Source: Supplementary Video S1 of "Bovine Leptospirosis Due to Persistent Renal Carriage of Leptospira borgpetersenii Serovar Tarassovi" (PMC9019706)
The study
The authors culture Leptospira, a genus of spirochete bacteria, from the urine of a US dairy cow and characterise the isolate, strain MN900, by genome sequencing, serotyping, protein and lipopolysaccharide profiles, and microscopy.

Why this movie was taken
It is part of the description of morphology and motility. It should show L. borgpetersenii serovar Tarassovi strain MN900; companion videos show two other strains of the species, serovar Hardjo TC129 and serogroup Ballum LR131. Bacteria were grown in liquid HAN medium at 29 °C to mid-late log phase (1–3 × 10^8 per ml), and 10 µl was placed on a glass slide under a coverslip. Imaging is dark-field: there is no stain or fluorescent marker, and objects that scatter light look bright on a darker background. Single panel, 213 frames. Frame interval and scale are not given; the paper's dark-field stills are at original magnification ×200.

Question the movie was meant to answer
What shape do the cells of this strain have, and how, if at all, do they move?

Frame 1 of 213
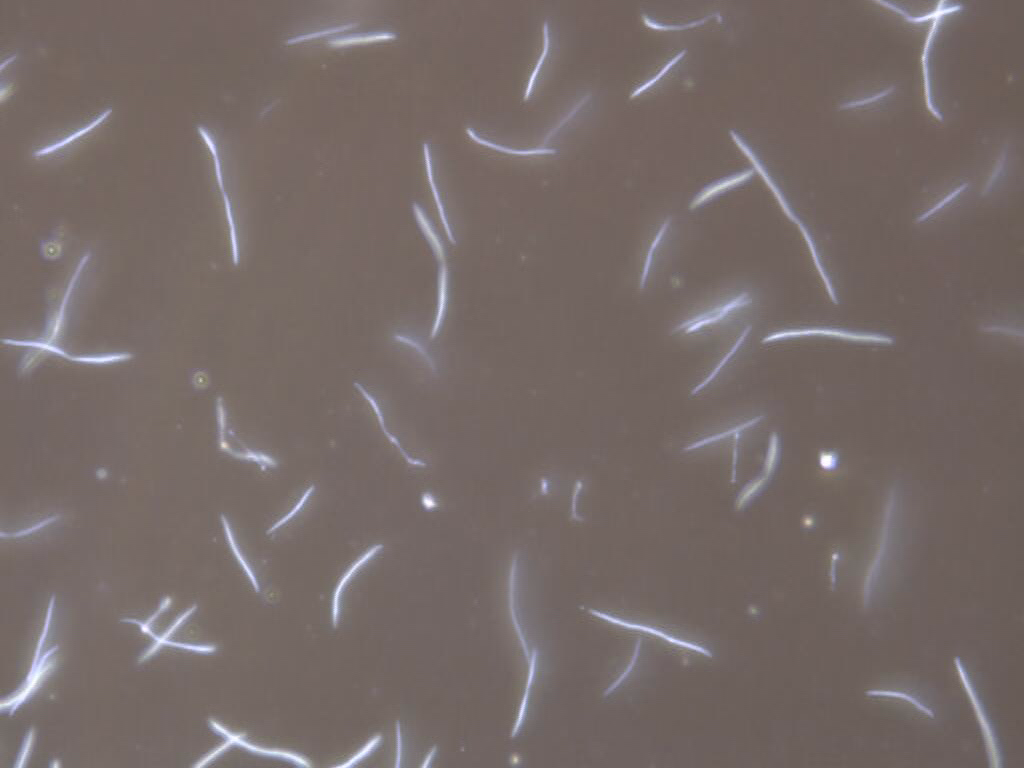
These are leptospires, very thin spirochetes in which a tightly coiled cell cylinder and two periplasmic flagella share one outer membrane. From work on other leptospires, each flagellum is anchored near one cell end and runs a short way inward beneath the outer membrane. Its motor bends that end into a spiral or hook and makes the body gyrate and roll. Swimming requires the two ends to work asymmetrically, with a spiral leading and a hook trailing, while symmetric ends leave a cell spinning in place. The movie asks which shapes and movements strain MN900 shows in liquid.

The population here is dispersed, mostly as separate slender cells with some crossing or clumped. Most are straight or gently bowed, and only a few have a clearly curled end, so the classic hooked outline is not prominent. The fine body coils are not resolved at this magnification. Length varies severalfold; some of the longest cells bend near the middle, perhaps as undivided daughters, expected in a culture still growing, or as two cells touching end to end. Faint, broad cells probably lie outside the focal plane, and the compact bright spots could be debris or rounded cells. One still frame cannot show which cells are motile.

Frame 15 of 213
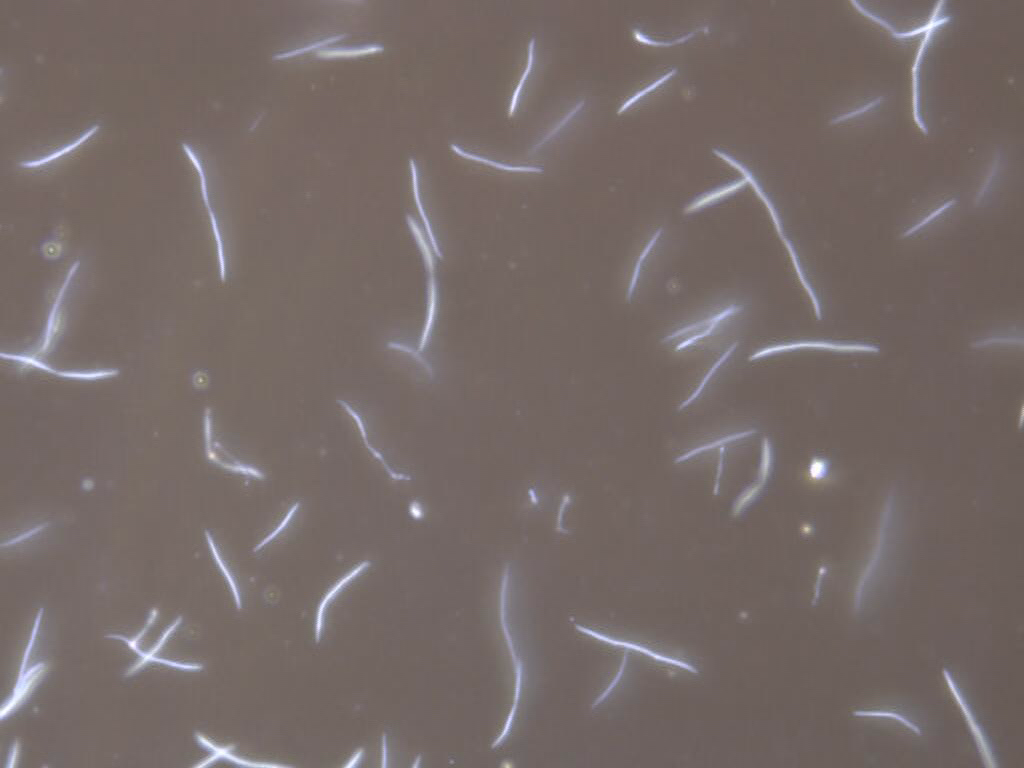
The leptospires are being carried along by the liquid rather than swimming. Nearly all move the same way by a similar small distance, whatever direction their long axis points, and the bright compact particles travel roughly with them. Swimming cells would head along their own axes and pass each other. A few ringed spots stay put, so those are probably dirt on the glass or optics, not the rounded cells I suggested earlier.

On top of this drift, cells tilt slightly and separate. A short cell pivots, and a fainter cell lags behind the bowed neighbour it seemed to touch, so the two were probably just overlapping at different depths. One apparent long cell is better read as two: its sharper lower half has its own tip, which first lies beside the end of the fainter upper half and then lines up with it. The changing angle between them therefore need not be a flexible joint in one body. Thermal jostling and uneven flow could explain all of this. No end visibly switches between hook and spiral, although rolling about the long axis could go undetected here.

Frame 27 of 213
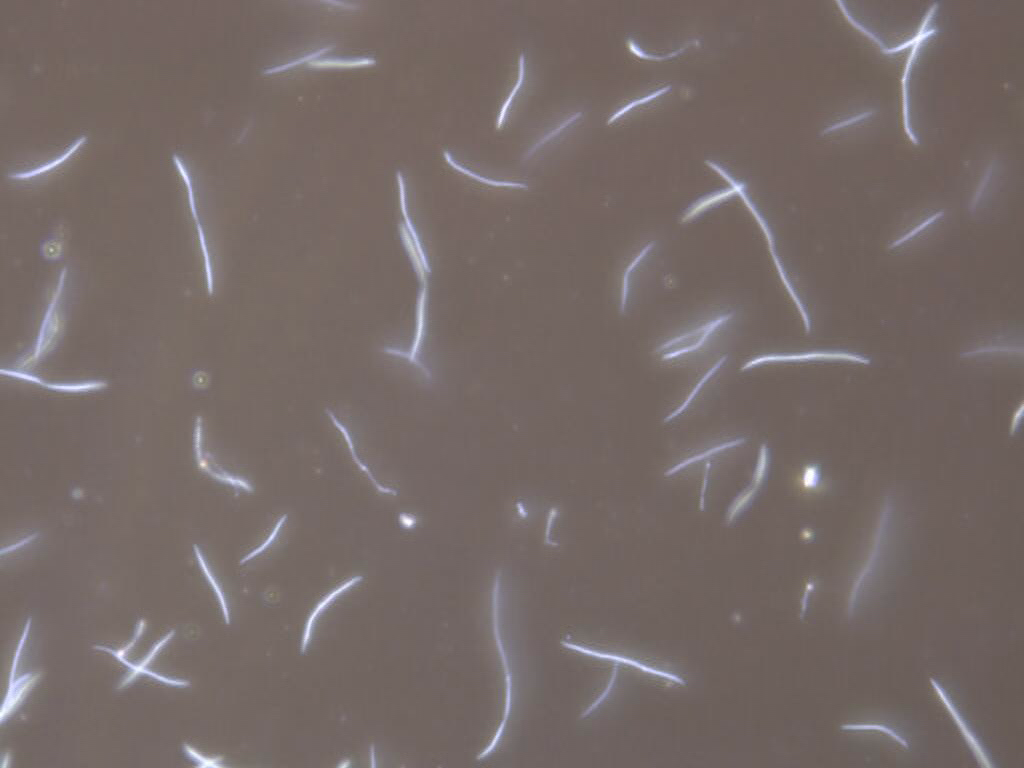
The leptospires are still being carried passively by the liquid, with no cell clearly swimming along its own axis. Most shift together by about the same amount, whichever way they point. Several broader, out-of-focus cells lag, including one lying across a long cell, whose crossing point shifts as a result. This fits flow that slows near the glass, with those cells probably at another depth, and suggests that this pair overlaps rather than being joined. The three-cell cluster keeps its arrangement, so those cells may be stuck together or simply sharing the same flow.

Some cell outlines change gently. One short cell goes from nearly straight to kinked, and another develops a clearer bend. A fixed bend turning about the long axis would look like this, as would slight flexing of a thin body. Flagellar motors could drive such a roll, but Brownian rotation and shear could too, and no repeated, rapid gyration of the ends is visible to favour the motors.

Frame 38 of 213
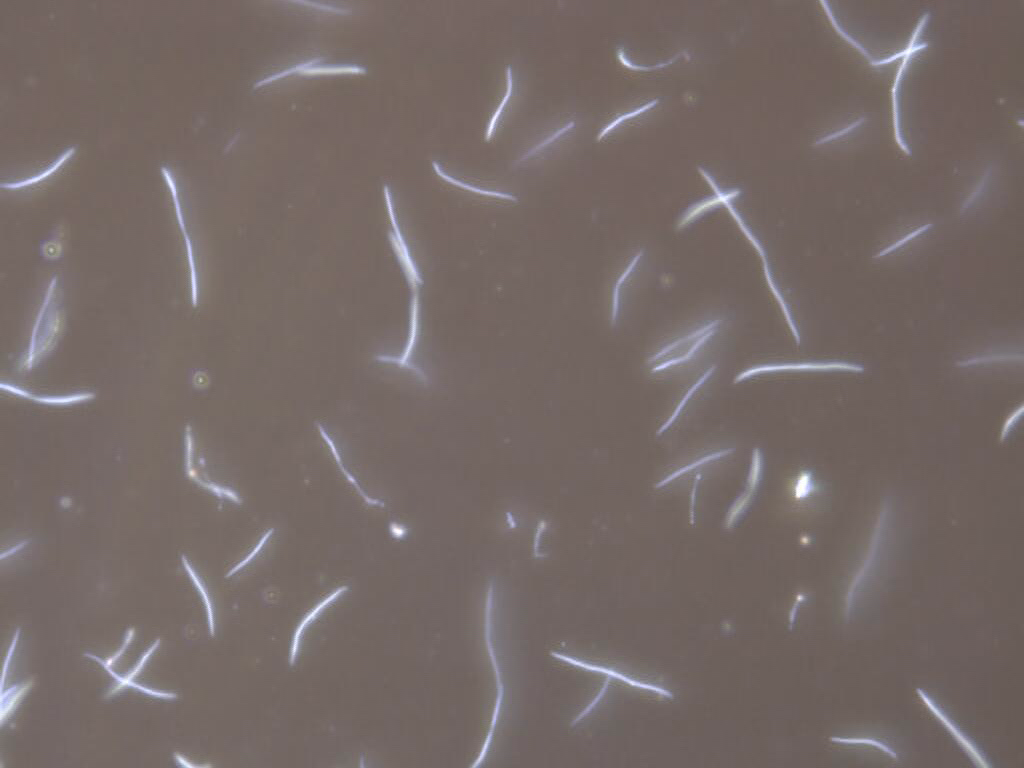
The leptospires still drift together at a steady pace, and none visibly swims along its own axis, so the liquid remains the main mover. Blurred, broad cells again travel less far than sharp ones, including the cell across the long leptospire; this fits slower flow at their depth.

Shape changes stay small and gradual. One short cell becomes more bowed, and a longer neighbour tilts slightly. Slow rotation of a curved body or slight flexing could produce either without motor activity. By contrast, the angular cell with a bright spot at its bend keeps nearly the same angle. A rapidly rolling kinked body would look alternately bent and straighter, so any roll here is too slow to show over these few frames. A thin strand with a knob at one end also lies across that cell's bend, so more than one body may be present. The cell with hooked ends keeps its general outline, without a visible switch to a spiral. The three-cell cluster still travels together, but the straight short cell that crosses its long member pokes out a little less on the far side, so that contact is probably a crossing.

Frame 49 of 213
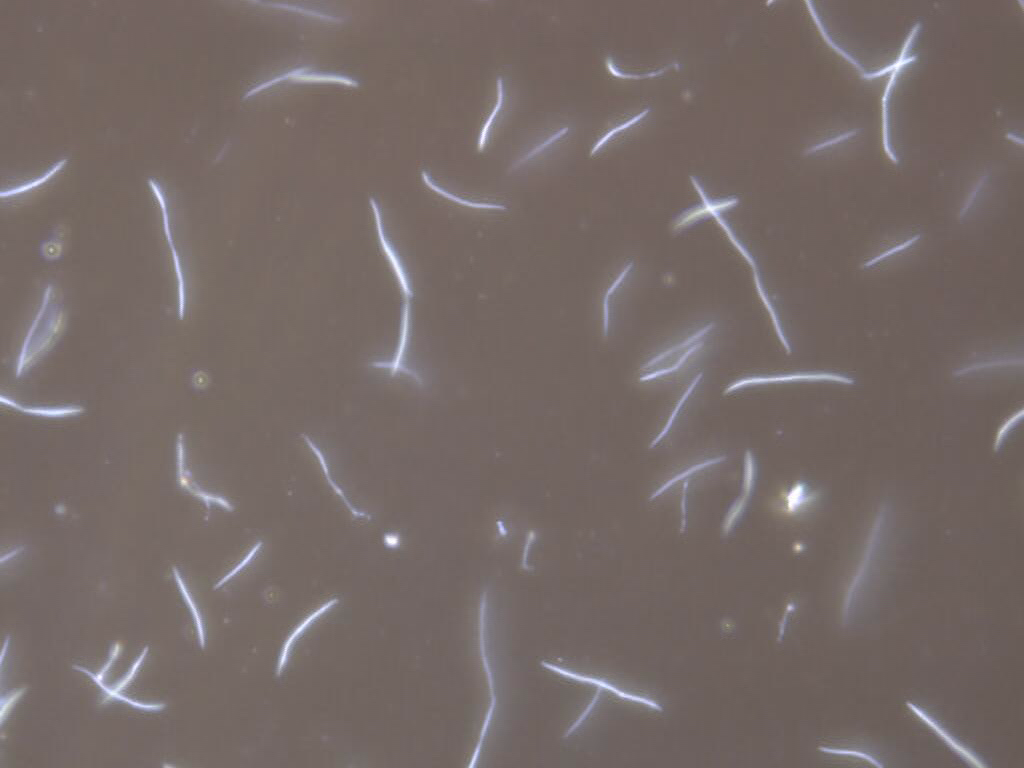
The leptospires are still carried by the liquid, with straight, bowed and hooked cells shifting together and none advancing along its own axis. Blurred cells again travel less, so the long leptospire keeps sliding relative to the one lying across it, confirming that they overlap rather than join. The faint strand beside the upper half of another long cell merges into a single outline, probably a second cell passing into line with it. In the three-cell cluster, the straight short cell slides until little of it shows beyond the long member, so this too is a crossing rather than a firm attachment.

The clearest individual change is in a short bowed cell, which straightens gradually while a curved neighbour keeps its bend. A fixed bow turned about the long axis would look like this, and so would slight flexing. The slow change looks more like Brownian rotation or shear than repeated motor-driven gyration, though without a frame interval a weak motor roll cannot be excluded. The hooked ends hold their shape, so there is still no sign of hook-to-spiral switching.

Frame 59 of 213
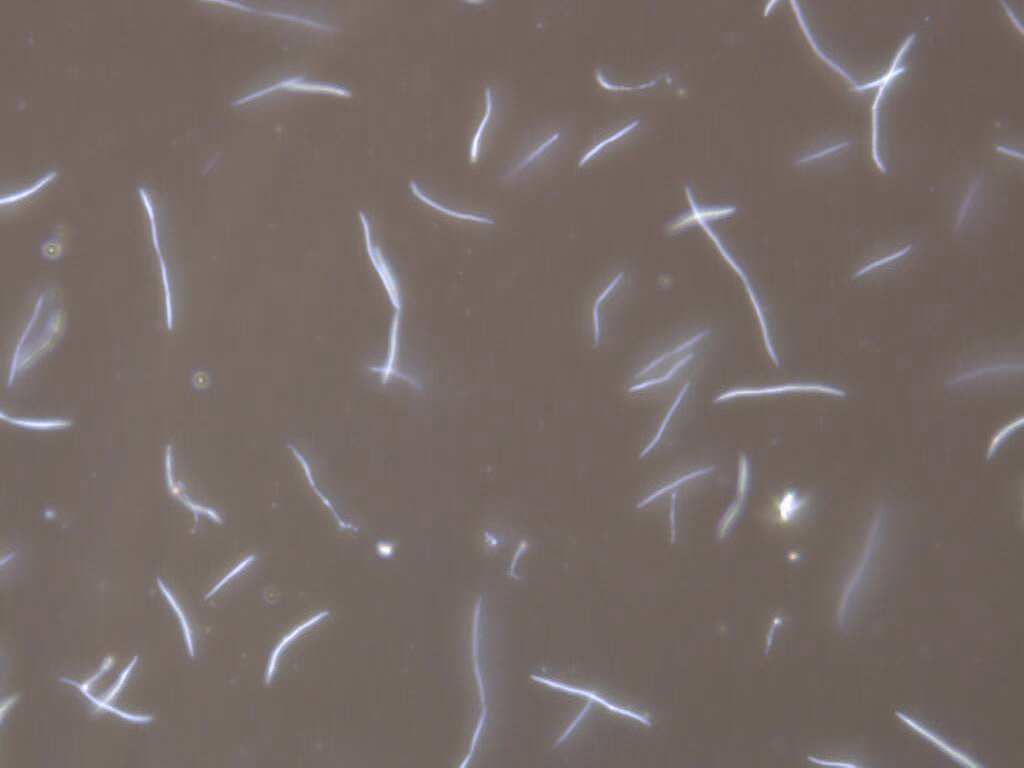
The leptospires remain passengers in the flow: straight, bowed and hooked cells all move on together, and none gains ground along its own axis. The strand that had merged with one long cell now separates on its trailing side, beside the lower part of that cell's upper half. This strengthens the idea of a second cell at a different depth, falling behind as the first passes over or under it.

Of two neighbouring short cells, one keeps its bow while the other flattens to nearly straight, with a trace of curve to the opposite side. A bow that passes through straight is what a curved body turning about its long axis would show, though slight flexing would look the same, and neither requires flagellar motors. The long crossed cell also trades its wavy outline for a smoother bow, fitting a flexible or slowly turning body. The angular cell opens slightly, and the straight member of the three-cell cluster slides almost off its long partner. The hooked cell holds its general form, and no end switches between hook and spiral.

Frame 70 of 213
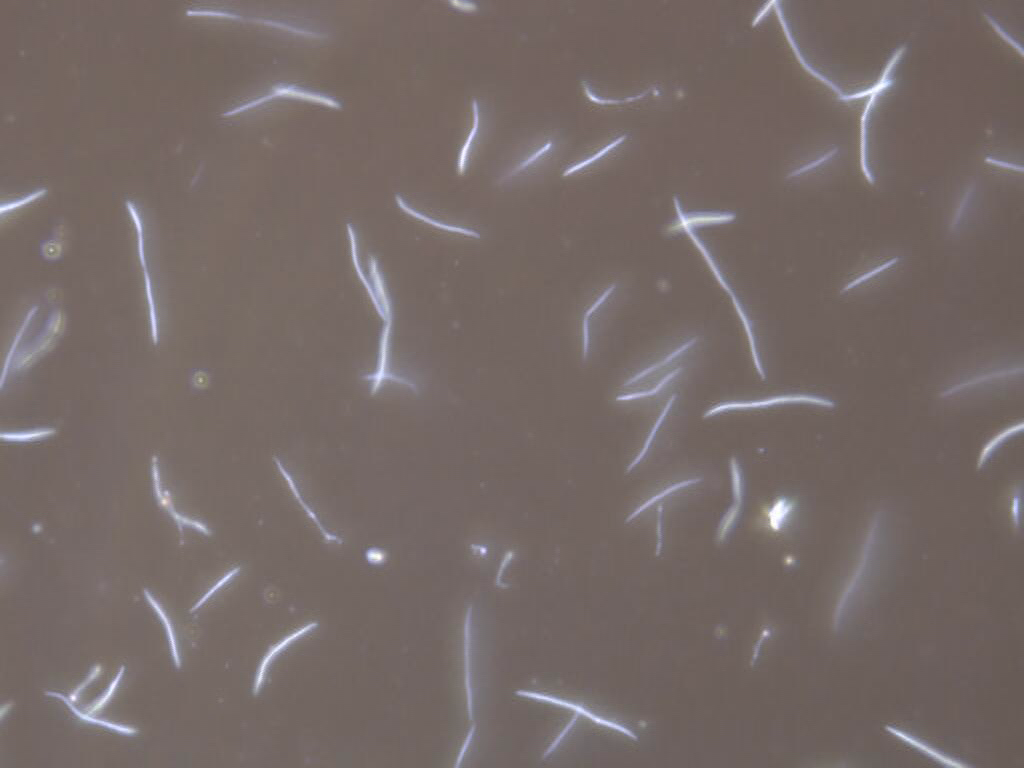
An apparent long cell now comes apart: the fainter upper and sharper lower segments, which met at a bend, show a gap with a separate tip on each side. They were two leptospires, their tips overlapping or lightly adhering, and not one cell flexing at a hinge; the sharper one simply gains on the other in the uneven flow. Division cannot be excluded, but the two tips lay side by side at the start. The liquid still carries most cells together whatever their orientation, and none clearly advances along its own axis. The blurred cell travels less far, so the long leptospire has slid until their crossing lies near its upper end.

The strand beside another long cell opens into a clear fork, while its lower end stays near the mid-cell bend. Simple lag should separate the whole strand, so it may also be pivoting, or its lower end may be stuck there; overlap could still hide a free end. Within the three-cell cluster, the knobbed short cell parts from the long one, so that contact was weak or chance too.

The angular cell goes on opening a little. Without repeated gyration, rotation or flexing in the flow suffices; motor activity remains unproven.

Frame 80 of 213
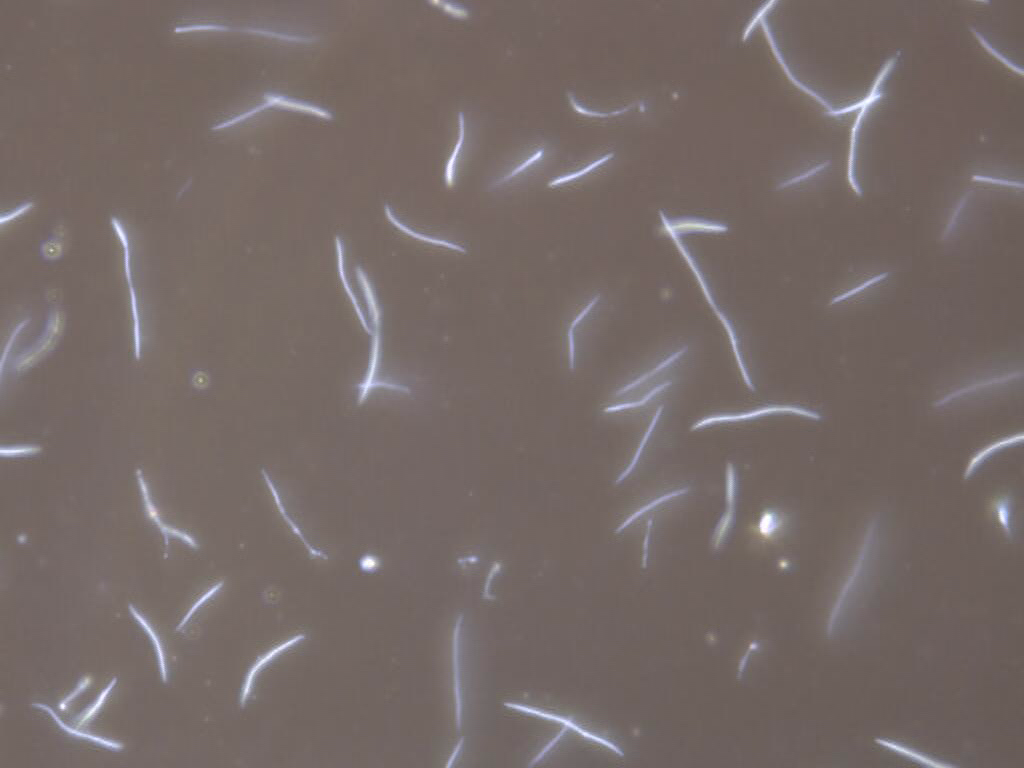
Flow still carries the leptospires together, with none advancing along its own axis, but one apparent long forked cell now resolves differently. The strand and the lower half form one smoothly bowed cell, and the other upper arm ends against its middle. The lower half therefore probably belongs to the strand, not to the arm as I assumed, so the "mid-cell bend" looks like a meeting point between two cells rather than a flexible joint or division site. Whether they adhere or merely overlap is unclear.

Other contacts loosen or form in the same way. The gap between the two segments of the low pair widens, and in the three-cell cluster the knobbed cell stands clear while the straight one reaches the long cell only near its tip. Near the forked group, a bright cell drifts across the upper end of a long one, its own tip still poking beyond.

The short cell that had flattened now bows weakly to the opposite side while its curved neighbour changes little. A bow that swaps sides favours a curved body turning about its long axis, which Brownian rotation could do; flexing or a weak motor-driven roll remains possible. The angular cell opens further. No hook-to-spiral switching is visible.

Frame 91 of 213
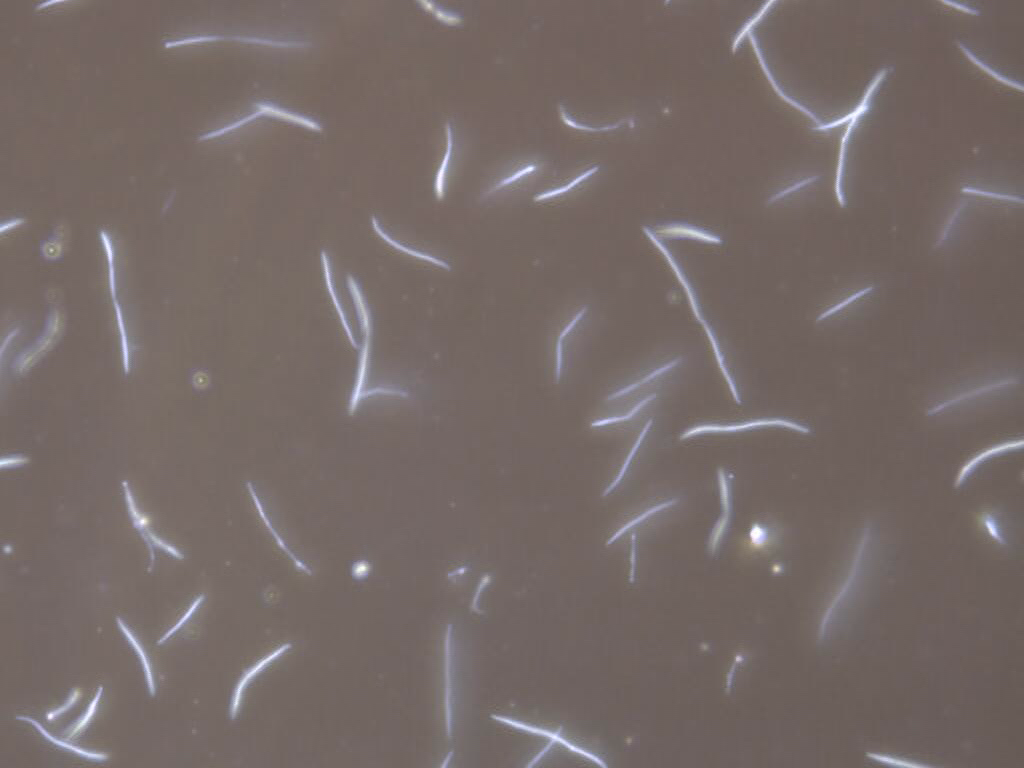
The leptospires are still carried by the flow, with none advancing along its own axis, and cells that seemed joined keep sliding apart. The upper arm beside the bowed cell now shows its own tip against that cell's side, and a fainter cell that crossed the bowed cell's lower end now extends from only one side. The blurred cell across the long leptospire lags until the pair forms a V. These partners travel at slightly different rates, so overlap at different depths is more likely than adhesion.

A thin cell nearby gradually loses the small hook or fork at its lower end, leaving a nearly straight tip. A fixed hook turning out of view could do this, as could a particle or short fragment slipping away. One such change, without repeated gyration, does not demonstrate motor-driven hook-to-spiral switching. Two short cells become more kinked, which again fits slow turning or slight flexing.

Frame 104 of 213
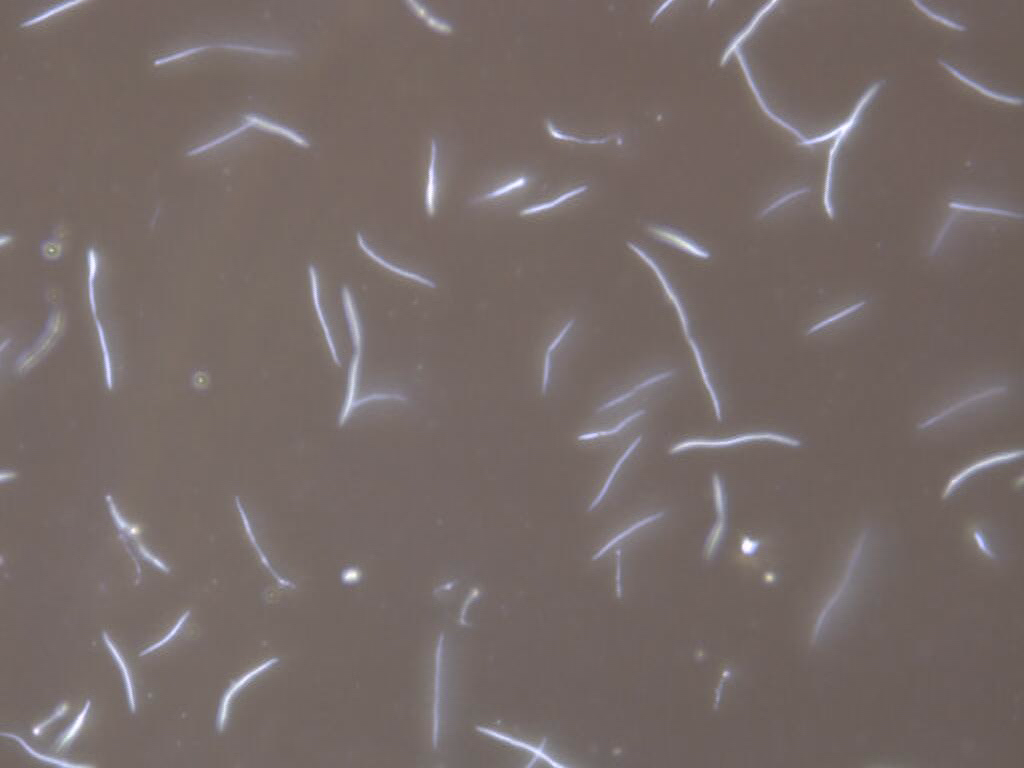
The flow is now pulling apart leptospires that had seemed joined, and none advances along its own axis. The long cell has moved clear of the blurred cell near its upper end, which tilts and lags behind. The upper arm beside the bowed cell has also drawn its tip away from that cell's side, leaving a gap. Both contacts were therefore overlap or, at most, weak and temporary adhesion. The three-cell cluster has loosened as well: its knobbed member stands clear of the long one, and the straight member reaches it at most by its blurred tip.

The angular cell, which has been opening slowly, now looks almost straight, and the thin knobbed strand lying across it begins to show beside it as a separate body. A kink turning edge-on to the view would look like this, as would unbending. The slender cell regains the small hook at its lower end, before that end reaches a stationary ringed spot, so the hook is real and had probably turned out of view and back, or flexed. This is one slow change, not the rapid, repeated gyration expected of a driven end.

